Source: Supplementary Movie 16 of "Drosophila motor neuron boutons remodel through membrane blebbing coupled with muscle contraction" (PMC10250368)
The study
The authors film neuromuscular junctions, where motor neurons contact muscle, in live, partly dissected third-instar Drosophila larvae. They ask how motor neurons add new boutons (round swellings of the nerve terminal) and test the roles of actin, myosin II and muscle contraction. Larvae are not anaesthetised, so the muscle can contract and move the preparation.

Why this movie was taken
It is one of several following bouton shape and non-muscle myosin II together. Left panel, labelled Membrane: motor neuron shape, from mCherry driven by DVGlut-LexA (the text calls it cytosolic, despite the label). Right panel, labelled Myosin II: GFP-tagged Sqh, the myosin II regulatory light chain, in a sqh-null background, so not restricted to neurons. Both are greyscale. An arrow marks the site of interest. This series was filmed after high-potassium stimulation; the movie's own caption does not repeat this. Spinning disk confocal, maximum projections. The printed clock runs 00:00 to 36:23, apparently min:s (398 frames, about 5.5 s apart if evenly spaced). No scale bar is visible in the frames supplied.

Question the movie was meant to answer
Does the shape of the nerve terminal change over time, and where is the myosin II signal before, during and after any change?

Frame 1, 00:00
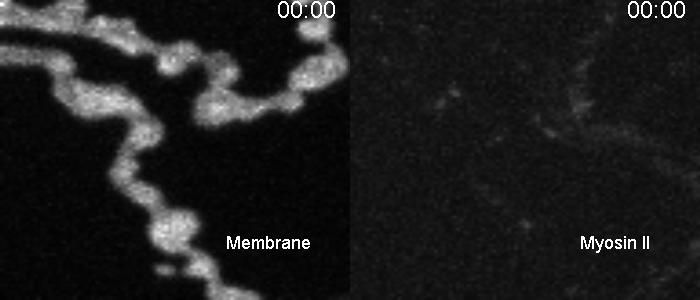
The motor neuron's terminal runs over a larval body-wall muscle as branches of boutons, swellings joined by narrower neurite. Boutons normally release glutamate onto the muscle, and the neuron adds more as the muscle grows. Other work shows that strong depolarization, such as the high-potassium stimulation used here, can trigger new boutons within minutes, at first lacking postsynaptic machinery. Non-muscle myosin II pulls on actin filaments, so it could tense the neuron's cortex and raise internal pressure until membrane bulges out, as in blebbing cells; muscle contraction might also squeeze the terminal. The movie tests whether myosin II gathers where the terminal changes shape.

At the start, two branches are well filled with cytosolic mCherry and look intact, with rounded and elongated boutons in continuous chains. A small outlying swelling beside the lower branch may be a bouton on a neck too thin to resolve, but one frame cannot show whether it is new. Myosin II is weak and does not outline the terminal: a few puncta overlap the large boutons, while faint strands partly run where there is no terminal, so some signal probably belongs to muscle or other tissue. Because Sqh-GFP is not neuron-specific and this is a projection, overlap alone cannot place those puncta inside the neuron.

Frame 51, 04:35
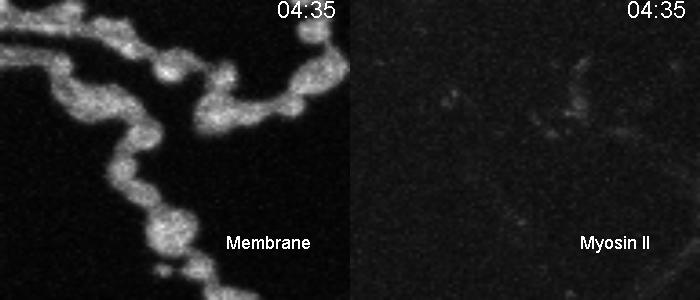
The motor neuron adds no separate bouton in these four and a half minutes, but it reshapes its upper branch. The small bouton just before the sharp bend gradually loses a dim shoulder between about 01:30 and 03:00, leaving a more compact swelling on a thinner neurite, while another small bouton beyond the bend rounds up and gains about a fifth in mCherry. The stretch beyond the bend also creeps outward by about a tenth of a bouton width, whereas the lower branch stays still. Cytoplasm may be shifting between boutons, or water may be redistributing after the potassium load, though slight tilt could contribute. From about 03:45, when the imaged depth steps slightly, the large bouton at the bend carries a dim fringe at its outer corner, too faint to call a bud. The outlying swelling keeps its place without growing, so it is not budding now.

A compact myosin II punctum abuts that same outer corner, just outside the mCherry outline, and holds its place and brightness from the start. The patch over the large bouton brightens and begins to resolve into two spots, one toward the neck and one toward the lower edge. Nothing yet ties either change to the reshaping.

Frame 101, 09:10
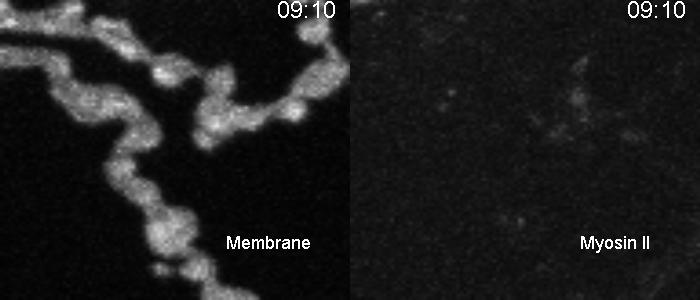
The motor neuron is now pushing a new lobe out of the large bouton at the bend of the upper branch. A dim, smooth bulge is clear at its outer corner by about 05:19 to 06:08; by 09:10 it has grown about fourfold in projected area, brightened and begun to pinch off, still broadly joined to its parent. Its edge advances at a nearly constant pace, about a third of the parent's width in five minutes. Classic blebs expand within 10 to 30 seconds (PMC4632591), so this steady creep resembles more closely the budding within minutes described at this synapse (PMC6709223). Pressure working against stiff surroundings, or actin-based extension, could each produce it. The lower branch stays still and the upper branch creeps outward by much less than the lobe advances, so a tissue shift is unlikely to explain it.

The myosin II punctum that sat just outside the outer corner stays where it was while the membrane advances past it, so it now overlaps the lobe's base. It does not intensify, and the lobe beyond it holds almost no myosin II. Over the parent, the patch is now two spots, and the one by the neck brightens by about a third. Tension in the parent's cortex is possible, but the cell of origin remains uncertain.

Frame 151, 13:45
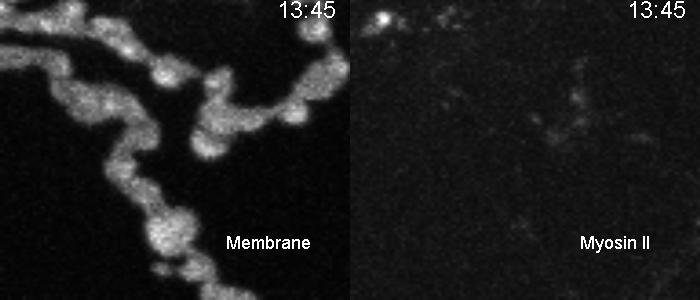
The motor neuron is enlarging the bud into a distinct small bouton rather than retracting it. The bud's projected area grows about two and a half times, fastest at first and then more slowly, and the dim groove separating it from the parent is recognizable from about 09:30. The parent narrows only slightly, and compared with the next large bouton along the branch it loses almost no mCherry. The cytoplasm filling the bud therefore probably comes from along the branch rather than from the parent alone. In other cells, blebs retract within 1 to 2 minutes (PMC4632591), so pressure here may act against a resisting cortex or muscle surface, or actin may be stabilizing the bud. Neighbouring boutons stay put, arguing against sustained muscle displacement.

Myosin II is now spreading into the bud. Signal within the area the bud comes to occupy roughly doubles by about 11:40 and then holds, while a punctum just outside the terminal stays level. Bleed-through of mCherry is unlikely, because the bright large bouton of the lower branch shows almost no myosin II signal. No ring forms at the groove. A brighter myosin II cluster enters the field from about 10:20 near the upstream end of the branches, far from the bud, so it is probably unrelated.

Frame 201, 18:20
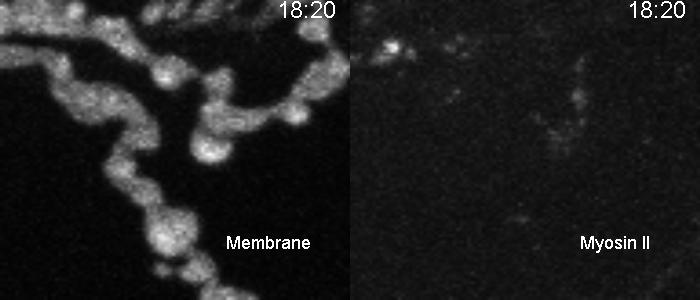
The motor neuron keeps expanding the bud into a rounded bouton, whose projected area gains about another third, while the groove toward its parent becomes clearer, mainly after about 16:00. Growth slows but does not reverse, which makes a transient bleb less likely; membrane addition or a new actin cortex may be stabilizing it, but neither is visible here.

Myosin II accumulates in the bouton during this expansion. Signal inside its outline doubles, mostly between 13:30 and 16:00, until it fills much of the bouton as a loose patch. Over the same minutes, the myosin II spot near the parent's lower edge fades by half, and an arc linking that spot to the groove brightens to a peak near 15:45 and then fades. A flow of myosin II from the parent into the expanding bouton would produce this pattern, although local disassembly and assembly could look similar. Puncta nearby do not change in step, and the rise begins before any visible depth shift, so focus is an unlikely cause. Myosin II in muscle above or below the bud cannot be excluded, but the signal follows the bouton's outline. No constricting ring appears.

From about 16:46, another stretch of terminal emerges beyond the upper branch, already extended and blurred, so deeper or shallower tissue is entering the imaged volume.

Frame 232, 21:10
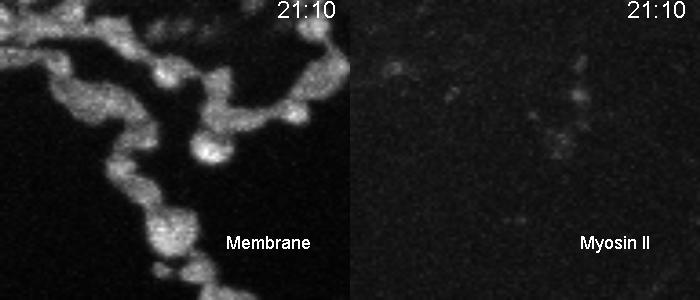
The motor neuron holds the new bouton in place, with only about a twentieth more area and no retraction. It stays rounded, rich in cytoplasm and separated from its parent by the groove for almost three minutes. Its outline persists while other tissue appears and fades with depth, so the groove is unlikely to be only tilt. Lasting support from added membrane or a rebuilt actin cortex remains plausible but unseen.

The bright myosin II cluster lies over the upstream ends of the two branches. It brightens abruptly at about 18:53 and nearly disappears by 21:10, while the blurred stretch of terminal returns and fades in step, so depth drives these changes. The cluster also slides steadily toward the lower branch, by about half a bouton width, while the original branches stay still. Another layer, perhaps muscle, is therefore really moving past them.

The myosin II gained by the new bouton is retained as a loose patch over the bouton and its groove side. Its brightness stays level through the cluster's large swings, so it does not follow the depth changes and the earlier gain stands. It persists after most of the expansion is over, without a constricting ring.

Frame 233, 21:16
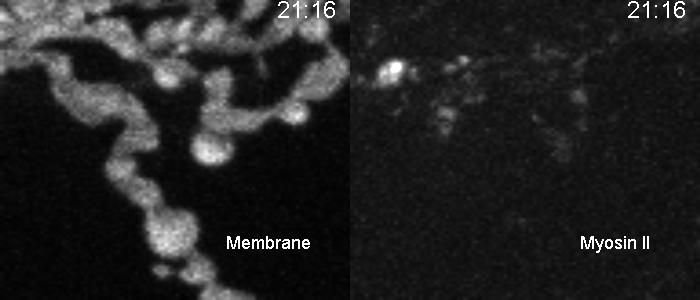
The new bouton keeps its size, rounded shape and groove in these six seconds, while the imaged depth abruptly changes around it. A whole chain of boutons beyond the upper branch, only a blur at 21:10, is now sharp. A neuron could not build that in one frame step, so these boutons already existed, and the small swelling and thin spur on them cannot be called new. The thin neurite leading into the bend fades at the same moment, probably leaving the imaged depth or being masked rather than breaking. The branches barely move sideways, so this step is a shift in depth, from muscle movement or refocusing.

The myosin II cluster over the upstream ends of the branches returns at full brightness together with this deeper or shallower tissue, along with smaller puncta near the lower branch. The patch at the new bouton changes no more than its usual frame-to-frame variation. Its brightness therefore does not depend noticeably on this depth step, which supports reading its rise during expansion as real accumulation.

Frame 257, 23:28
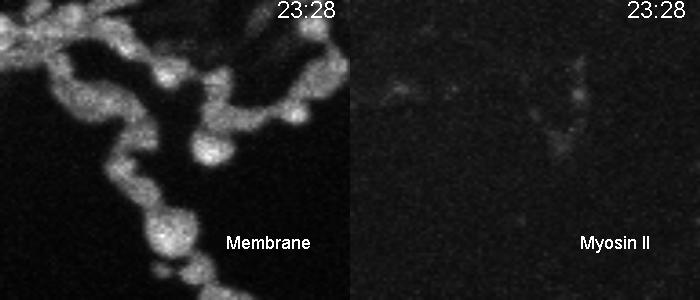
The new bouton is stable through these two minutes. It neither clearly grows nor retracts, and its rounded outline and groove stay the same while the surrounding tissue changes. The neighbouring chain of boutons, which appeared in a single step, fades almost completely by 23:28, as expected if it is leaving the imaged depth. The chain and the myosin II cluster also slide toward the original branches, the cluster by about half a bouton width, although the branches near the bouton hardly move. The neighbouring layer is therefore both leaving focus and truly shifting, perhaps because muscle is slowly creeping or relaxing. The thin neurite entering the bend is faintly visible again, which supports the earlier reading that it did not break. That the bouton's shape survives the depth shift in both directions makes tilt an unlikely cause of the groove.

The myosin II cluster dims in step with the fading chain, again pointing to depth rather than disassembly. Over the new bouton, the myosin II patch stays and is if anything slightly stronger, so the bouton keeps the myosin II it gained while it holds its shape. No ring forms.

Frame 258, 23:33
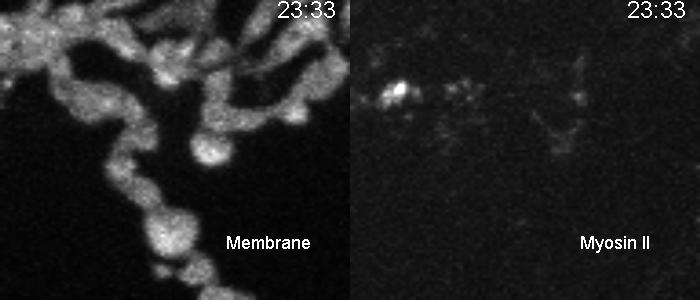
The new bouton keeps its size, rounded shape and groove in these five seconds, while the imaged depth jumps again. The neighbouring chain of boutons, almost gone at 23:28, returns whole in one frame step, so none of it is newly grown. This repeats the sudden appearance and slow fade that began at 21:16, and within the step the original branches stay almost fixed sideways. A contracting muscle would usually drag them along the fibre, so refocusing against slow drift now seems likelier, though a purely vertical twitch remains possible. Refocusing does not explain the chain's continuing slide, because it returns nearer the original branches than it was at 21:16.

The myosin II cluster brightens with the chain, again probably through depth rather than assembly. The myosin II at the new bouton keeps its brightness across the jump, so it does not share the cluster's dependence on depth. It forms faint strands converging on the groove and bud, one from the parent's edge and one beginning outside the terminal, which may belong to another cell. No ring closes around the groove.

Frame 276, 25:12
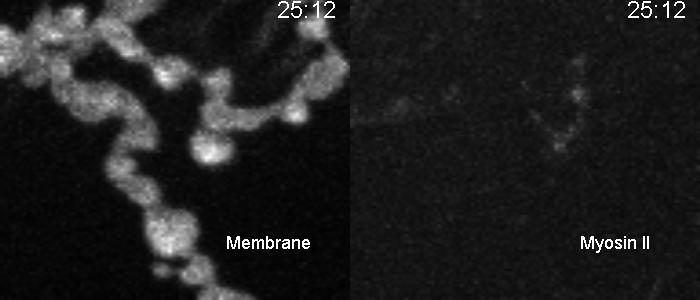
The new bouton remains stable, with no convincing growth, retraction or tightening of its groove over these 100 seconds. The neighbouring chain of boutons fades smoothly and is almost gone by 25:12, while the thin neurite entering the bend reappears from about 24:23. The neuron is therefore intact and different depths are being imaged. This is the second sudden appearance followed by a fade over one to two minutes, which further favours slow focus drift with correction. The fading layer also keeps sliding, its myosin II cluster by nearly half a bouton width toward the lower branch, so part of the tissue is genuinely creeping while the branches near the bouton stay fixed.

The cluster dims with the chain, but the puncta along the parent's edge and over the bud persist, and the signal in the bud is slightly stronger than at 21:10. They therefore probably lie at the depth of this terminal. That fits myosin II in the neuron's cortex, though adjacent muscle or glia is possible, and one strand still extends beyond the terminal. The bouton thus keeps its myosin II, now as strands meeting at a bright spot over the bud, without a ring.

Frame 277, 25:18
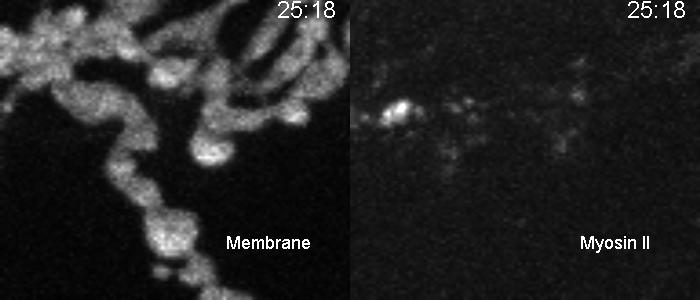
The new bouton persists through this six-second step with the same width, rounded outline and groove. The neighbouring chain of boutons returns whole in the same step, for the third time after a slow fade, with the branches almost fixed sideways. That again favours refocusing over contraction. The returning tissue now overlies the neck just before the bend, so the neck looks broader, but the groove of the new bouton lies clear of it. A separation that survives three such jumps is probably a real constriction between bouton and parent.

The bright myosin II cluster reappears with the chain. It has slid far enough to lie beside the lower branch, on the side away from the upper branch, where there is no mCherry. It therefore probably belongs to muscle, glia or another cell rather than to this motor neuron. At the new bouton, the converging strands blur in this frame, but the signal over the bouton keeps its strength, so this step shows neither recruitment nor loss.

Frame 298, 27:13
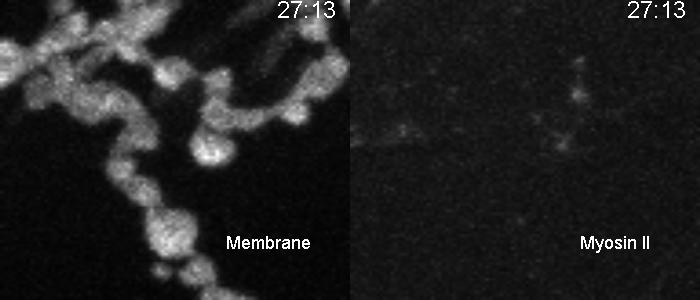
The new bouton is maintained as a separate swelling, with no convincing outgrowth or retraction, and its groove stays distinct. The neighbouring chain fades gradually. Around 25:56 to 26:13 one of its boutons seems to merge with the large bouton further along this branch, but it then fades away and leaves that bouton's outline intact, so the terminals probably overlapped in projection. The upstream end of the lower branch, where it joins the main terminal, has begun to shift toward the bouton-bearing stretch, although the boutons further along stay still. The slide is therefore no longer confined to the neighbouring layer.

The myosin II cluster beside the lower branch fades smoothly with the chain, which fits slow depth drift, and slides by another half bouton width. Over the same time the signal at the new bouton gathers into a bright patch in the middle of the bouton, joined to its groove side, while another punctum persists along the parent's edge. The total over the bouton remains as strong as at any time so far. Myosin II may be reorganizing within the bouton, although sharper focus could contribute, and no ring forms.

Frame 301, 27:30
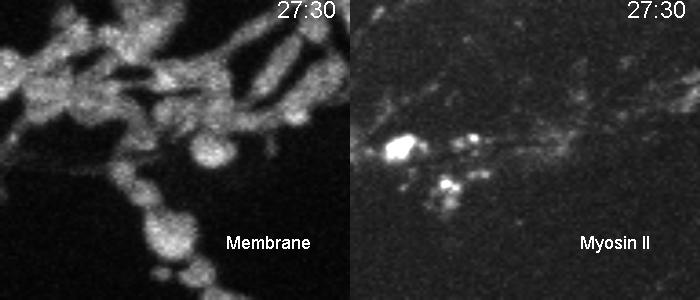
The new bouton keeps its position and rounded outline over these 17 seconds, while the imaged depth shifts in two steps. The neighbouring chain returns by 27:19, as in the earlier jumps. At 27:30 the shift goes further: more terminal overlies the parent and bend, and a thin process beside the lower branch and a short spur below the upper branch appear together. Their simultaneous arrival makes preexisting structures likelier than new filopodia or boutons. The original boutons barely move sideways within these steps, so refocusing still fits best, though a vertical muscle movement remains possible.

The myosin II cluster beside the lower branch reappears at 27:19. At 27:30 the whole myosin II panel becomes brighter, including areas without tissue structure, so the imaging or display must have changed and part of the gain is not biological. The depth shift also brings in further puncta and long strands, many where mCherry is absent, probably in muscle, glia or other tissue. The punctum on the bouton becomes a diffuse patch continuous with a strand crossing beyond the terminal. Its brightness in this frame cannot be compared with earlier ones, so it says nothing about neuronal recruitment.

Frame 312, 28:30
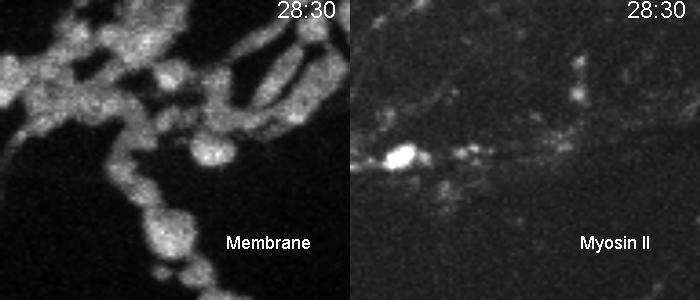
The motor neuron keeps the new bouton at the same place and rounded form for this minute, while the depth shift of 27:30 gradually reverses. Terminal overlying the parent thins out, so the bend is again resolved as a narrow, upright segment beside a separate round bouton. The short spur and the thin process beside the lower branch fade rather than shorten from their tips, which supports depth over retraction. Meanwhile the upstream terminal slides steadily toward the boutons, by about a quarter of a bouton width per minute, and stays in focus, so this is real movement of tissue. The boutons beyond the bend and along the lower branch stay still.

The bright myosin II cluster beside the lower branch slides in the same direction at a similar rate, which strengthens the case that muscle or another tissue is moving. The puncta nearer the lower branch dim sharply. Two puncta sharpen along the bend, probably through focus. Over the new bouton, the diffuse patch resolves into a bright short bar within the bouton, with fainter signal on the groove side. Allowing for the panel's brightness step, this is about as much myosin II as before 27:30, so the bouton keeps what it gained. No ring forms.

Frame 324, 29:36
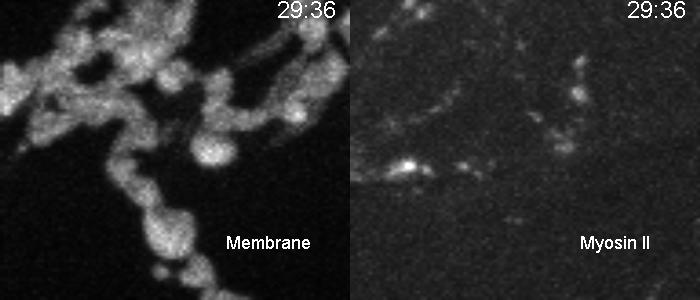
The motor neuron maintains the new bouton as a compact, rounded swelling, with no convincing outgrowth or retraction over this minute. The overlapping terminal keeps thinning out smoothly. The neighbouring elongated boutons dim along their whole length, and the neurite crossing from the main terminal to the bend fades without pulling back from an end, which fits slow depth drift rather than pruning. A small, bright bouton within the neighbouring group stands out as the terminal around it fades, so it is probably unmasked rather than newly formed. The upstream terminal continues its in-focus slide while the boutons further along hold their place.

The myosin II cluster beside the lower branch slides further and dims strongly together with its companions. Because the upstream terminal moves the same way without dimming, the slide is probably real tissue creep and the dimming a separate loss of focus. Some companions now cross the lower branch in projection, so overlap there does not make them neuronal. At the new bouton, myosin II resolves by about 29:14 into two short bars, one on the groove side and a brighter one across the middle of the bouton. The two puncta along the bend persist. No closed ring forms.

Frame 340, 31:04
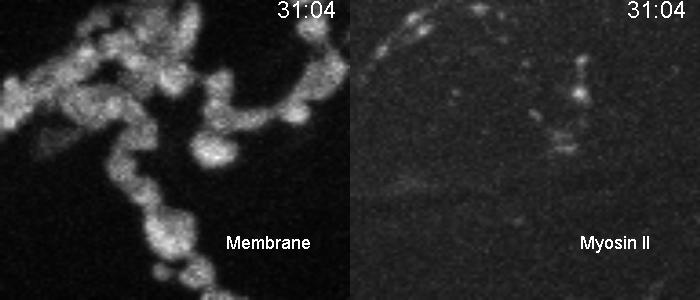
The motor neuron keeps the new bouton attached and rounded, with its groove clear and no convincing growth or retraction; a slight shoulder on its outline is too small to call a second bud. Around it, slow depth drift probably continues. A bouton beside the start of the lower branch loses its thin process first, then dims almost to nothing without breaking up. Pruning would more likely shrink or fragment it. The upstream terminal keeps sliding toward the boutons, by about a third of a bouton width in this interval, so depth is not the only thing changing. With the overlying terminal gone, the small bright bouton I assigned to the neighbouring group proves continuous with the bend, so it probably belongs to the original upper branch.

The myosin II cluster beside the lower branch fades to a haze by about 30:37, before that bouton has fully faded, whereas the two puncta along the bend's edge persist. Over the new bouton, the two bars first seen about 29:14 recur at the same places, one near the groove and one across the bouton, blurring and sharpening between frames. Their recurrence suggests a lasting arrangement of myosin II in the bouton rather than chance flicker, but they do not join into a closed ring.

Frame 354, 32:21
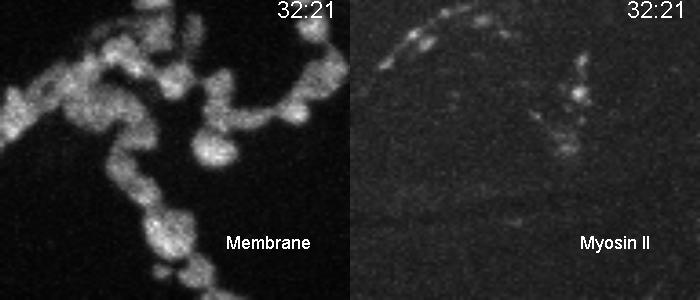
The motor neuron keeps the new bouton rounded and attached, so more than twenty minutes after budding it behaves like a stable addition. The slight shoulder seen at 31:04 does not grow into a second bud. The small outlying swelling of the lower branch is equally static. Elsewhere slow depth drift probably continues: the dim bouton beside the start of the lower branch disappears by about 32:00 without shrinking or fragmenting, and the neighbouring elongated bouton dims along its whole length. The upstream terminal slides by another third of a bouton width, and a dark gap opening within it probably marks overlapping boutons separating as it moves.

A curved strand of myosin II puncta beyond the main terminal becomes more continuous and shifts in the same direction as the upstream terminal, while the boutons further along stay still. Most of it lies just outside the mCherry outline, so it probably belongs to muscle, glia or another tissue moving together with the terminal. The two puncta along the bend persist. Over the new bouton, the two bars remain at the same places, blurring and resharpening, and are somewhat fainter than at 29:14, without forming a ring.

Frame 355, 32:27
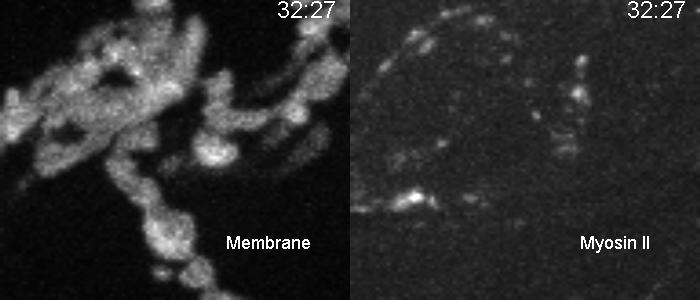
The motor neuron keeps the new bouton rounded, attached and about the same size through this six-second step, while the imaged depth jumps again. Broad, elongated boutons return across the main terminal, and the bouton beside the start of the lower branch, gone by about 32:00, is back at full length with a trace of its thin process. A neuron could not regrow it this fast, which confirms that its fading was not pruning. The faint small swelling beside the new bouton arrives in the same step, so it is probably also preexisting. The original branches barely move sideways, so refocusing still fits better than contraction.

The bright myosin II cluster beside the lower branch also returns, again where mCherry is absent, so it is probably not neuronal. The puncta along the bend hardly change, and over the new bouton the signal resharpens into two bars, within earlier flicker. Neither recruitment nor a ring is evident.

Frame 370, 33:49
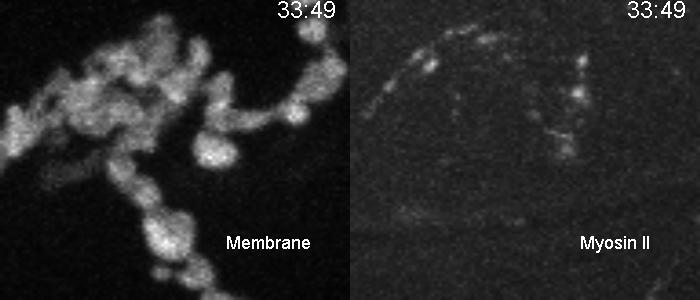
The motor neuron keeps the new bouton rounded, attached and little changed in size, again with no sign of further budding or retraction. Around it, the slow depth drift resumes. The bouton beside the start of the lower branch dims to a ghost along its whole length without shortening, and the faint swelling beside the new bouton is gone by about 32:54. A small round swelling stands out at the main terminal's edge from about 32:54, as overlying terminal thins, and then fades too, so it was probably unmasked rather than newly formed. The main terminal itself slides further toward the boutons and crowds the neck before the bend.

The myosin II cluster beside the lower branch falls to a haze by about 33:22, while the puncta along the bend persist. At the new bouton, the bar on the groove side becomes a thin strand leading into the groove, a short line there by 33:49, above a patch that stays over the bouton. Myosin II could be holding the neck, but at 33:33 the strand starts outside the terminal, and the groove does not tighten. Another cell's myosin, or changed focus, remains as likely for the strand.

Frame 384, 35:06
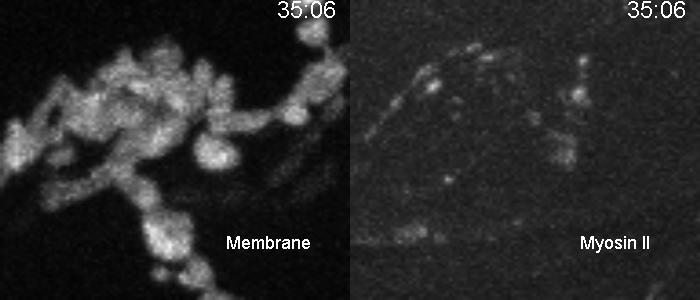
The motor neuron keeps the new bouton rounded and attached, with no further budding or retraction. Around it, the slow fade continues until 34:39. The bouton beside the start of the lower branch disappears without shortening, and an elongated bouton in the main terminal fades out, leaving an open cleft. Both are back at full length in the next frame, at about 34:44, with faint parallel processes beyond the upper branch, too quickly for regrowth. The boutons further along do not jump sideways in that step, so refocusing remains likelier than contraction. Separately, the upstream terminal goes on sliding in focus toward the boutons.

The myosin II strand leading to the new bouton's groove becomes clearest at 34:39, when the cleft is almost empty of mCherry. The strand crosses that gap, so at least part of it probably belongs to muscle, glia or another cell, which weakens the idea that it is a neck structure within the neuron. By 35:06 it has blurred into a diffuse patch, as at earlier jumps, while the puncta along the bend persist. The myosin II within the bouton's outline is separate from the strand and slightly stronger than at 33:49. The groove did not tighten while the strand was sharp.

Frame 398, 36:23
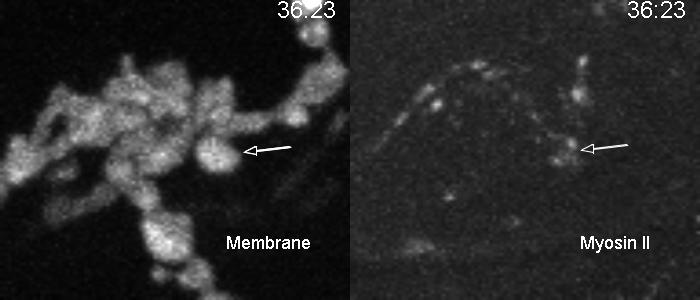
The motor neuron ends the film with the new bouton, the site the arrow now marks, still rounded and attached about half an hour after it budded, so it is a stable addition and not a transient bleb. Nearby boutons dim without shortening until 36:12 and partly return in one step by 36:23, again probably through refocusing.

The curved myosin II strand slides steadily toward the main terminal's lobe, continuing across that step, and the terminal's upper lobe shifts inward with it while the new bouton stays almost fixed. The upstream terminal has now slid far enough to overlap the parent and bend. This is real movement rather than focus, perhaps of muscle or glia carrying the terminal with it, though the strand could lie along the terminal itself.

A dotted myosin II line runs toward the groove, and within the bouton the signal forms a bright punctum near the groove plus a patch across the bouton. Myosin II thus sat at the site before budding, entered the bouton as it expanded and has remained there, about as strong, once the brightness step is allowed for, as when expansion slowed. It never formed a ring, and without a neuron-specific label its cell of origin is inferred only from its fit to the bouton's outline.

